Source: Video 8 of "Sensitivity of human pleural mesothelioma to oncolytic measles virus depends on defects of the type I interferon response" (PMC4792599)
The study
The authors expose human malignant pleural mesothelioma cell lines, established from patients' pleural effusions, and some healthy primary human cells to the attenuated Schwarz vaccine strain of measles virus, and compare infection, viral replication and cell survival between them.

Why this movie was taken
It is one of a set of time-lapse films of individual cell cultures given the virus. The cells are a mesothelioma line, probably Meso11 (Meso163 if it is Video 9), plated a day earlier and exposed to recombinant measles virus encoding eGFP at a multiplicity of infection of 1. Grey is transmitted light; green is eGFP encoded by the virus, so it reports viral gene expression in cells. Single panel, 10x objective, no scale bar. The printed clock (days:hours:minutes at the end) runs from 0 to 4 days 16 h 30 min, about 30 min per frame. How clock zero relates to virus addition is not stated.

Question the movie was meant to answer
Does the virus replicate in these cells, and what happens to the cells' number, shape and survival over time?

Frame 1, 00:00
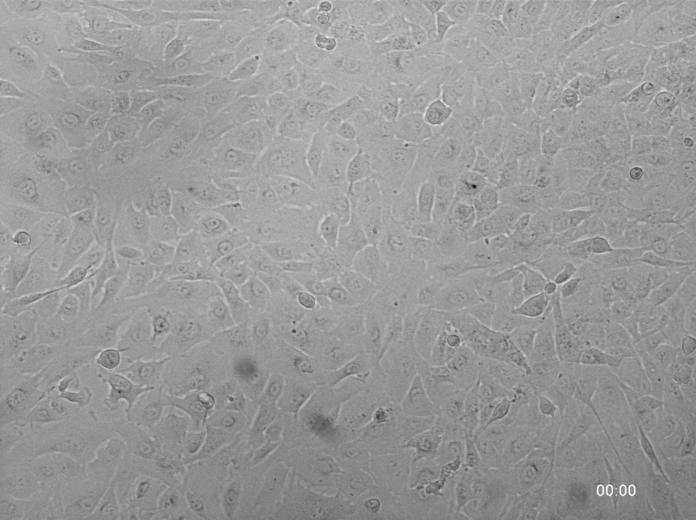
The culture is a nearly confluent sheet of human pleural mesothelioma cells that has met, or is about to meet, measles virus carrying an eGFP gene. Flat polygonal cells with oval nuclei and visible nucleoli lie edge to edge with spindle-shaped neighbours, the mixed epithelioid and elongated habit common in mesothelioma lines. The cells are well spread and attached. The few round, refractile ones are probably dividing, or dying or loosely attached after plating; a single frame cannot separate these.

From other work, the Schwarz strain's H protein binds CD46, and also nectin-4 or SLAM where present, and its F protein then fuses the viral envelope with the plasma membrane. The viral polymerase transcribes and copies the RNA genome in the cytoplasm, so eGFP appears only after viral genes are expressed. Infected cells then display H and F themselves and can fuse with receptor-bearing neighbours into syncytia. A competent type I interferon response can stop this, and many tumour cells have lost part of it.

No eGFP signal is detectable yet and no clear syncytium stands out, so this is the baseline. Such close contact between cells would favour spread by fusion, if the virus can replicate here.

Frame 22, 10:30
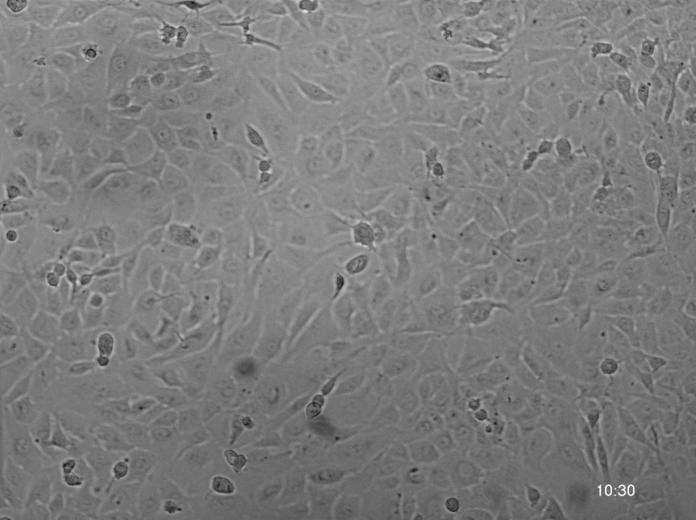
The mesothelioma cells are still in the virus's silent phase: no eGFP is detectable by 10:30, and no clear syncytium has formed. At other times in measles infection, entry, primary transcription and reporter maturation commonly take half a day or more, so this silence does not yet mean resistance.

Meanwhile the sheet stays alive and nearly confluent, but its cells keep changing shape and neighbours, as motile, spindle-forming cells do. Rounded, refractile cells have become more numerous, and most of that rise had already happened by 02:00. Some sit in smooth, equal pairs, as expected of cells finishing mitosis; others are shrunken, lobed or clumped, which looks more like dying or detached cells. The rise came early, without eGFP and without marked thinning of the sheet, so division and ordinary turnover after plating probably explain much of it. An early response to virus particles remains possible, since this film has no uninfected control.

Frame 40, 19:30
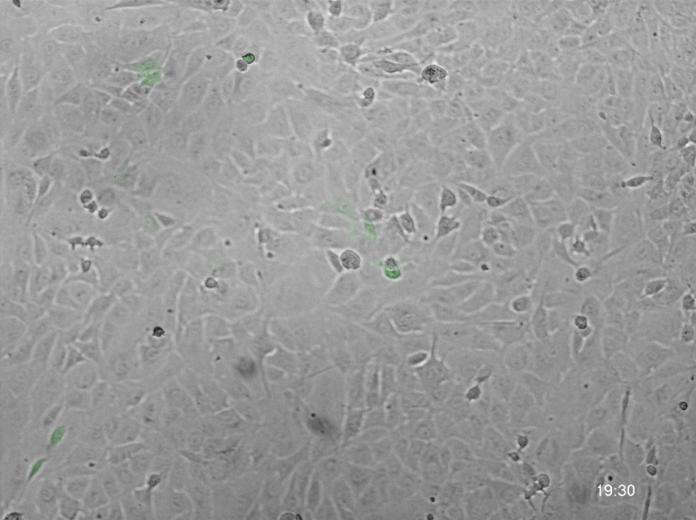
The virus has broken its silence: a few mesothelioma cells now express viral genes. The first faint eGFP appears at 16:00, in one cell near the lower left corner, and by 19:30 nine cells or small patches carry it. The polymerase must therefore be transcribing in these cells, which shows entry and gene expression but not yet production of new virus. Most lie far apart, with a looser cluster of three in the centre, which suggests independent infections by the inoculum. An MOI of 1 predicts more infected cells, so many may still be below detection, or infection here is less efficient than the titre implies.

The first positive cell also shows that early viral expression does not stop mitosis: it rounds up at 16:30 and by 17:00 is two small bodies, which spread as a pair of eGFP-positive spindle cells sharing the mother's signal. The broader patches could be spread single cells or early fusions; no syncytium is clear.

The sheet remains nearly confluent. Most rounded cells lack eGFP, and a lobed, bleb-like cluster resembling apoptosis had appeared by 15:00 without any, so visible viral expression does not account for most of this turnover.

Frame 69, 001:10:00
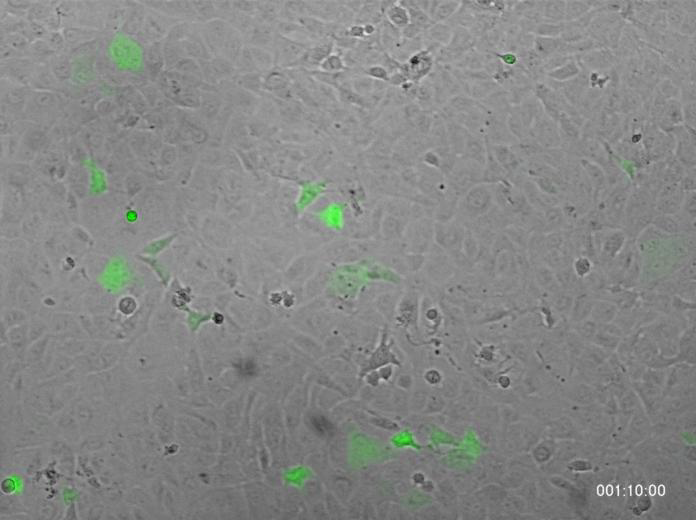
The virus is now expressing strongly in the cells it entered, and in some of them infection is followed by death. Over 14.5 h eGFP-positive cells or patches rise from nine to about twenty. Many brighten steadily while staying flat and attached, so viral gene products accumulate for hours before any visible damage.

Next to the left-hand group, one spread eGFP-positive cell contracts and blebs by 1d 03:00, then shrinks to a small bright sphere by 1d 09:00. Near the lower left corner, a possible first fusion ends in death: from about 1d 04:30 a dim, branched, retracting cell meets a bright one, and by 1d 06:00 the bright cell has dimmed while its partner has brightened, as if cytoplasm passed between them, though rounding could add to this. The joined pair blebs by 1d 07:00 and loses its eGFP between 1d 07:30 and 1d 08:00, leaving debris. Both cases resemble apoptosis. Rounding alone is not death, though: in the central pair, cells round up and later spread again.

Along the lower part of the sheet, one cell lights up at about 21:00 and adjoining cells follow from 1d 00:30 to 1d 05:00, suggesting local spread, though delayed expression from the inoculum could look similar. Their unequal brightness argues against a well-mixed syncytium, since soluble eGFP should equalise. Most of the nearly confluent sheet remains eGFP-negative, and negative cells also die.

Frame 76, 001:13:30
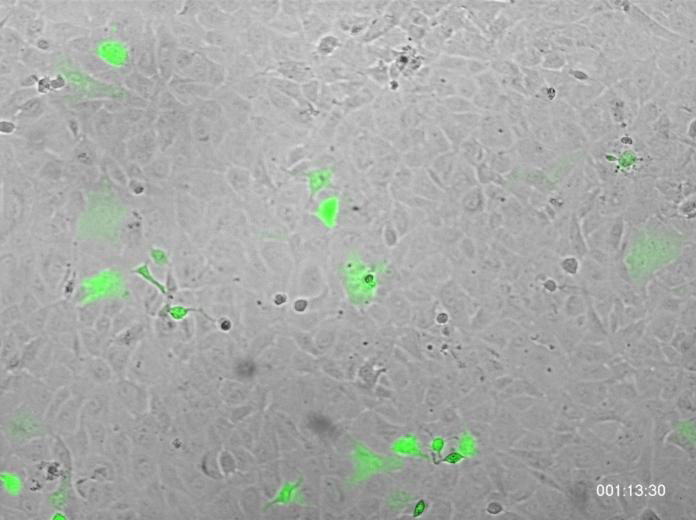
The virus is now very probably fusing cells. Between 1d 11:00 and 1d 11:30, the elongated, bright eGFP-positive cell at the upper end of the left-hand group gives way to a much broader, dimmer patch, filling what had looked like a large, flat, negative cell at its lower end. The positive area grows almost threefold and mean brightness falls to about a third, while total eGFP barely changes. Existing eGFP has therefore been shared out, as expected when H and F on an infected cell open it into a neighbour; new synthesis would raise the total. The donor stays visible as a thin tail above the patch, which makes simple flattening a poor explanation, although I cannot count nuclei here.

Infected-cell death also moves on. The small bright sphere next to this group and a shrunken eGFP-positive body near the upper edge both lose their signal between 1d 11:30 and 1d 12:00 and leave dark, lobed debris in place, so their membranes have probably ruptured, as in late apoptosis. Toward the right edge, another positive cell contracts and sheds fluorescent blebs from 1d 11:00. Along the lower row, positive cells retract to thin or rounded bodies, still separate and unequally bright.

Faint new patches appear and others brighten, so viral expression is still widening, though most of the sheet remains negative and attached.

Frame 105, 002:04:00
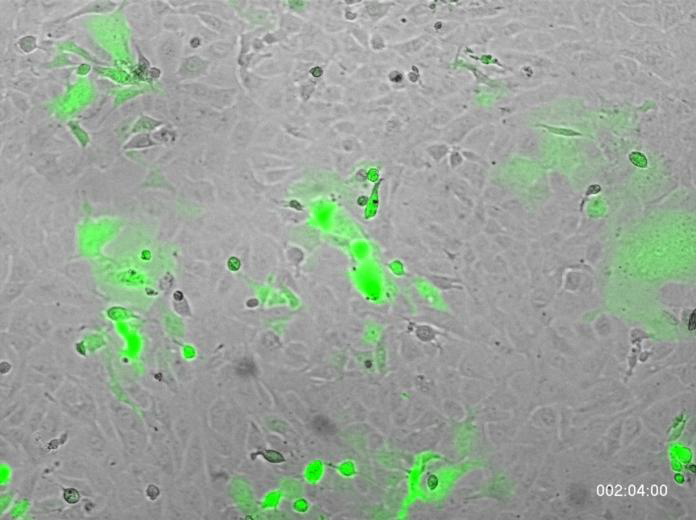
The virus now appears to be passing from cell to cell. New eGFP gathers mostly around the older foci while mesothelioma cells between them stay negative, so late expression from the scattered inoculum explains the pattern less well.

Fusion is now building a large syncytium at the right edge. There, a patch about one cell wide grows, especially after 1d 21:00, into a smooth area covering several cells' territory, with few clear internal borders. Just ahead of it, neighbours light up at 1d 20:30 as dim patches still separate from it, and by 1d 22:30 to 2d 00:30 they have joined it. Shared cytoplasm would look like this, and its sustained brightness despite the spread implies continued viral expression. Single-cell spreading is now unlikely, though nuclei remain uncountable. In the left-hand group, a second large, flat cell beside the broad patch fills with dim eGFP by 1d 20:30.

Other positive cells contract: the central patch condenses between 1d 18:30 and 1d 21:00, and the left group's bright, flat lower patch narrows after 2d 01:30. Several round up along the lower edge. This is probably cytopathic retraction, but it is not proof of death, and most of the sheet remains attached.

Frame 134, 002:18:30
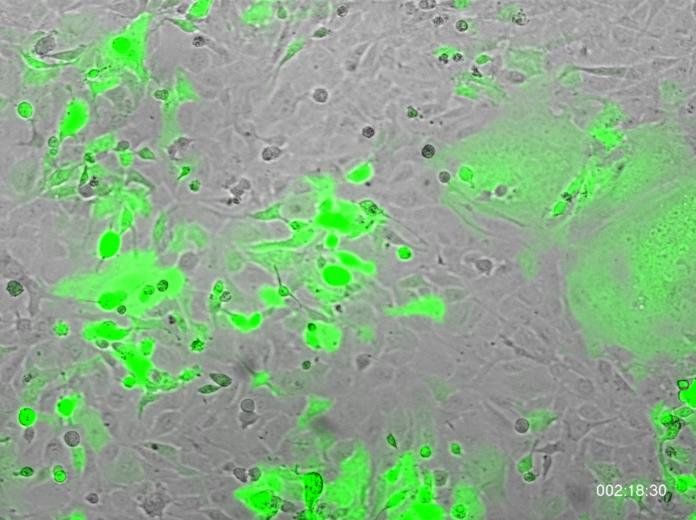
The virus is now building syncytia at several foci, while separate infections fill in between them. At the right edge, the fused area gains a dimmer, ragged lobe from about 2d 14:30, which by 2d 18:30 is nearly as bright as the main body and has a smooth outline. Newly fused cells sharing eGFP through common cytoplasm would do this, and spreading of one cell would not. The diffuse patch above it becomes a second smooth, syncytium-like area by about 2d 08:30. The two now abut, but a visible boundary leaves their merger unproven.

The left-hand group is probably fusing too: borders inside its dim patch fade, and by 2d 11:00 it is an even area several cells wide, with brighter, separate cells around it. Along the lower edge, adjoining cells light up by 2d 09:00 and part of them forms a smooth dome by 2d 13:30. Between 2d 15:00 and 2d 16:00 this dome contracts into a dense, bright body trailing thin fibres, probably the first syncytium to pull itself in.

Elsewhere on the left and in the centre, new positive cells fill gaps between foci, especially after 2d 13:30. They stay small and unequally bright, so released virus or limited contact transfer is probable. More positive cells round up or retract, but negative cells still cover much of the sheet.

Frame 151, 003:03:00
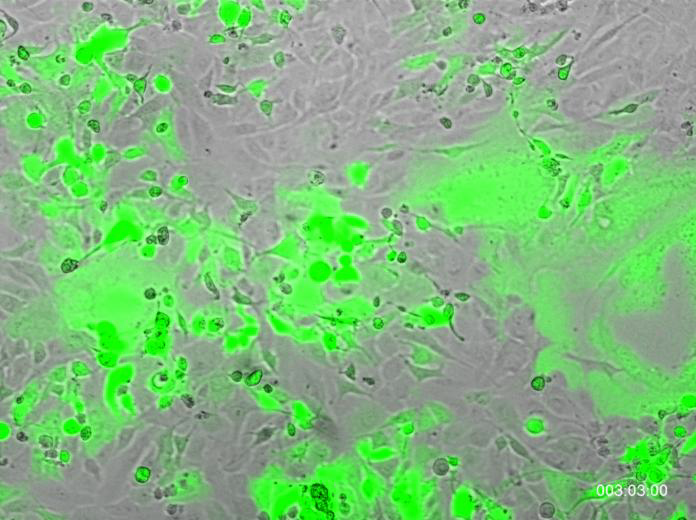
The virus keeps enlarging its syncytia, and the largest begins to thin from within. In the left-hand group, the fused patch broadens and dims between 2d 20:00 and 2d 23:00, as dilution into newly joined cytoplasm would predict, then rounds up and brightens at its centre by 3d 03:00. Cytoplasm, and perhaps nuclei, is probably being drawn inward.

The two fused areas on the right become broadly continuous by about 2d 23:00, so they have probably merged, and their front keeps taking in neighbours. The upper part develops a brighter core. In the lower part, from about 2d 22:00, signal-poor zones open around a bright, granular core that contains vacuoles. They widen and join, and by 3d 03:00 a smooth, signal-free area is bordered on one side by the core, whose eGFP continues into a band around the area. Cytoplasm has probably been pulled away from a thinned or bare patch; the core keeps its signal, so neither rupture nor death of the whole syncytium is shown.

Elsewhere more eGFP-positive cells round up or shrink, especially at upper left and in the centre, while attached negative cells persist between foci.

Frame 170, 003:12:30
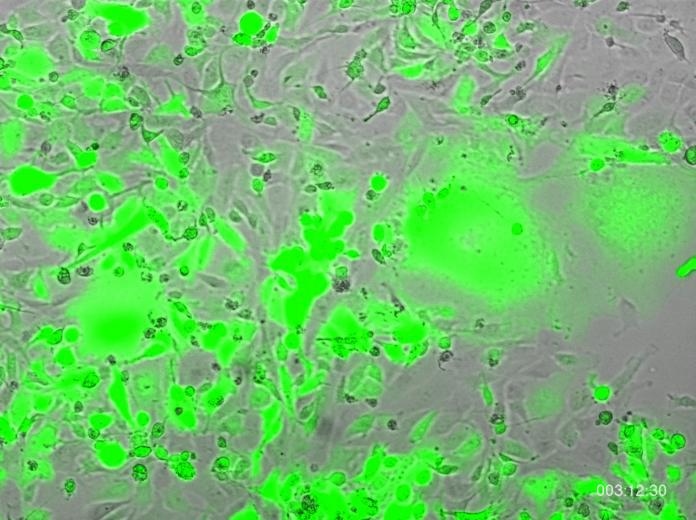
The large syncytium on the right is now collapsing and tearing apart, as fused cytoplasm contracts inward and loses hold of the substrate. Around the signal-free area noted earlier, the rim brightens, thickens and fills with vacuoles between 3d 03:30 and 3d 06:30, then gathers into a dense eGFP-rich body at the edge by 3d 09:30. At 3d 10:00 the thin lower lobe breaks into ragged strands. At 3d 10:30 the body is drawn out into a taut strand running to the edge, and by 3d 11:00 it has almost left the view, leaving a nearly bare area with a few spindle cells. It is still full of eGFP as it goes, so it recoils under tension and is not seen to rupture.

The upper part splits from about 3d 08:00, as a dim gap opens between a thick, blurred mound and a smaller one beside it. Actomyosin tension on failing adhesions probably drives this. The left-hand syncytium also condenses around a bright centre, and central positive cells pack into a lobed mass.

Meanwhile more individual cells become eGFP-positive at left and along the upper edge, so infection spreads as the sheet thins locally.

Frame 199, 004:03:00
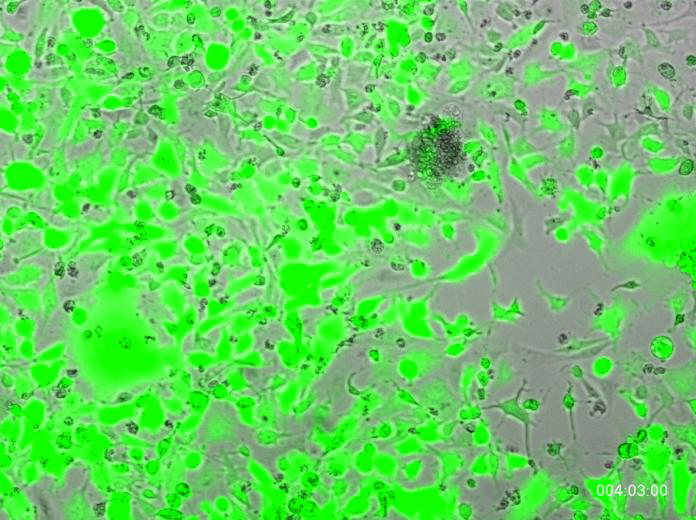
The large syncytium on the right dies in this interval, after collapsing. By 3d 15:00 its mound has pulled in its edges, leaving taut retraction fibres anchored at the margin, which supports contractile tension on failing adhesions. By 3d 15:30 it is a compact body, and its last strand to the smaller mound gives way by 3d 16:30. It is still full of eGFP at 3d 17:30. At 3d 18:30 blebs cover its surface, and at 3d 19:00 one swells into a large blister. By 3d 20:00 most of the signal is gone, a dark remnant is left, and the blister is a thin, nearly eGFP-free balloon of probable membrane, gone by 4d 00:30. Blebbing followed by ballooning and loss of soluble eGFP points to membrane rupture, as in necrosis or late apoptosis; the death pathway cannot be told.

Collapse is not always final. The left-hand syncytium draws into a small, sharp-edged body between 3d 18:30 and 3d 21:30, then broadens again by 4d 00:00 with its eGFP intact. The smaller right-hand mound also stays bright, so it has probably not ruptured. Meanwhile infection widens: most cells on the left and centre now express eGFP, mostly as separate cells. Spindle cells, some eGFP-positive, enter the gap but do not close it, so infected cells can remain attached and mobile.

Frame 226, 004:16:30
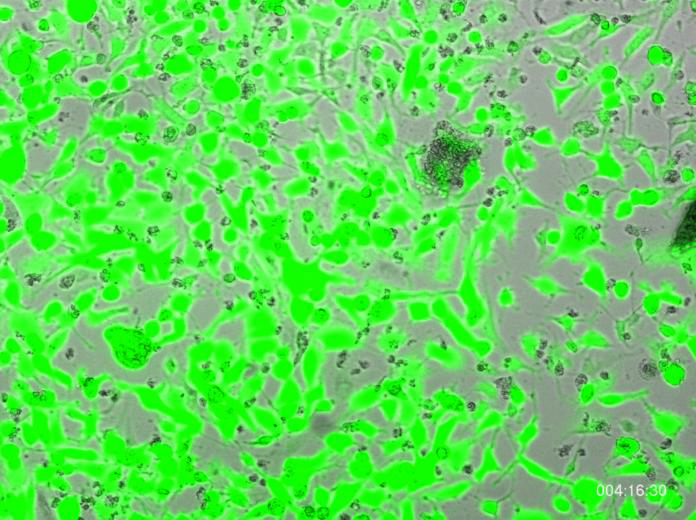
The infection is now nearly culture-wide, and the left-hand syncytium follows the large one into collapse. It narrows slowly, then between 4d 14:00 and 4d 15:30 shrinks abruptly to a small granular body beside newly bare ground. It keeps its eGFP, as the first syncytium did just before losing signal, so rupture is not shown.

The right-hand mound, still intact in my last note, draws back toward the edge from about 4d 05:00, leaving a tapering tail that is still bright at 4d 12:30. By 4d 16:30 it is almost out of view, so its fate is unknown. A dark, granular mass with little eGFP appears beside it at the edge from about 4d 04:30, while the mound is still bright. This is more likely a separate dead remnant, perhaps the piece that recoiled past the edge earlier, than the mound itself.

Most attached mesothelioma cells now express viral genes, and gaps widen between them as they retract or are lost amid dark debris. Yet many infected spindle cells stay spread and partly repopulate the cleared area. The spread since the first few foci strongly supports productive replication; death lags behind expression, and is incomplete when the film ends. Without an uninfected control, some single-cell loss may be ordinary turnover.

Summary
Measles virus enters mesothelioma cells, expresses its genes in the cytoplasm, then spreads by fusing neighbours and probably also by infecting separate cells. The nearly confluent sheet shows no eGFP until 16:00; nine cells or patches carry it by 19:30 and about twenty by 1d 10:00. Some infected cells shrink and bleb from 1d 03:00. At 1d 11:00–11:30 one bright cell shares its eGFP with a flat neighbour: the area almost triples while the total barely changes, as expected when H and F open cytoplasm into neighbours. By 2d 04:00 a smooth syncytium is growing at right, and smaller ones form at left and along the lower edge by 2d 13:30. Two areas at right probably merge by 2d 23:00. Many cells between foci stay separate and unequally bright. The large syncytium thins from within by 3d 03:00, splits, loses one part by recoil at 3d 10:00–11:00, and its main mound blebs and loses most eGFP between 3d 18:30 and 3d 20:00. By 4d 16:30 most attached cells express viral genes, the left-hand syncytium has collapsed and the right-hand mound has withdrawn from view, yet many infected spindle cells remain spread.

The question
The movie answers partly. Replication is strongly supported: eGFP expands from nine foci at 19:30 through clustered spread at 2d 04:00 to most attached cells at 4d 16:30, which late expression from the inoculum explains poorly. Infectious progeny were not measured, and fusion alone can spread viral genomes. Shape change is clear: syncytia form, cells round up or retract, and giant cells collapse (2d 04:00, 3d 12:30, 4d 16:30). Attached cells become fewer and gaps widen, but fusion and detachment prevent a reliable count. Death is convincing in places and incomplete at the end. Without an uninfected control, its share due to virus is unknown.

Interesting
First, infected cells differ in fate: some fuse into giant syncytia while many stay separate and unequally bright. CD46 levels or interferon responses could differ between cells; in other mesothelioma lines a related vaccine strain enters through CD46 and not nectin-4 (PMC5609906). The difference is clear, the cause a guess. Sort cells by CD46, or add an interferon reporter, then film infection.

Second, the largest syncytium contracts and tears loose before losing eGFP, leaving taut retraction fibres (3d 06:00–3d 20:00), while the left-hand one draws in and broadens again (3d 18:30–4d 00:00) before its own collapse. Contractile tension may break adhesions before membranes fail. I am fairly sure of the order, less of the cause. Inhibit myosin II after fusion, with a membrane-impermeant death dye, and compare caspase and MLKL inhibitors.

Third, eGFP-positive spindle cells stay spread and enter the cleared area (3d 20:00–4d 16:30). Infected cells might carry virus across gaps, tolerate infection, or simply be at an earlier stage. Their persistence is clear; the benefit to the virus is speculative. Track individuals longer with a death dye, and test sorted survivors for infectious virus.

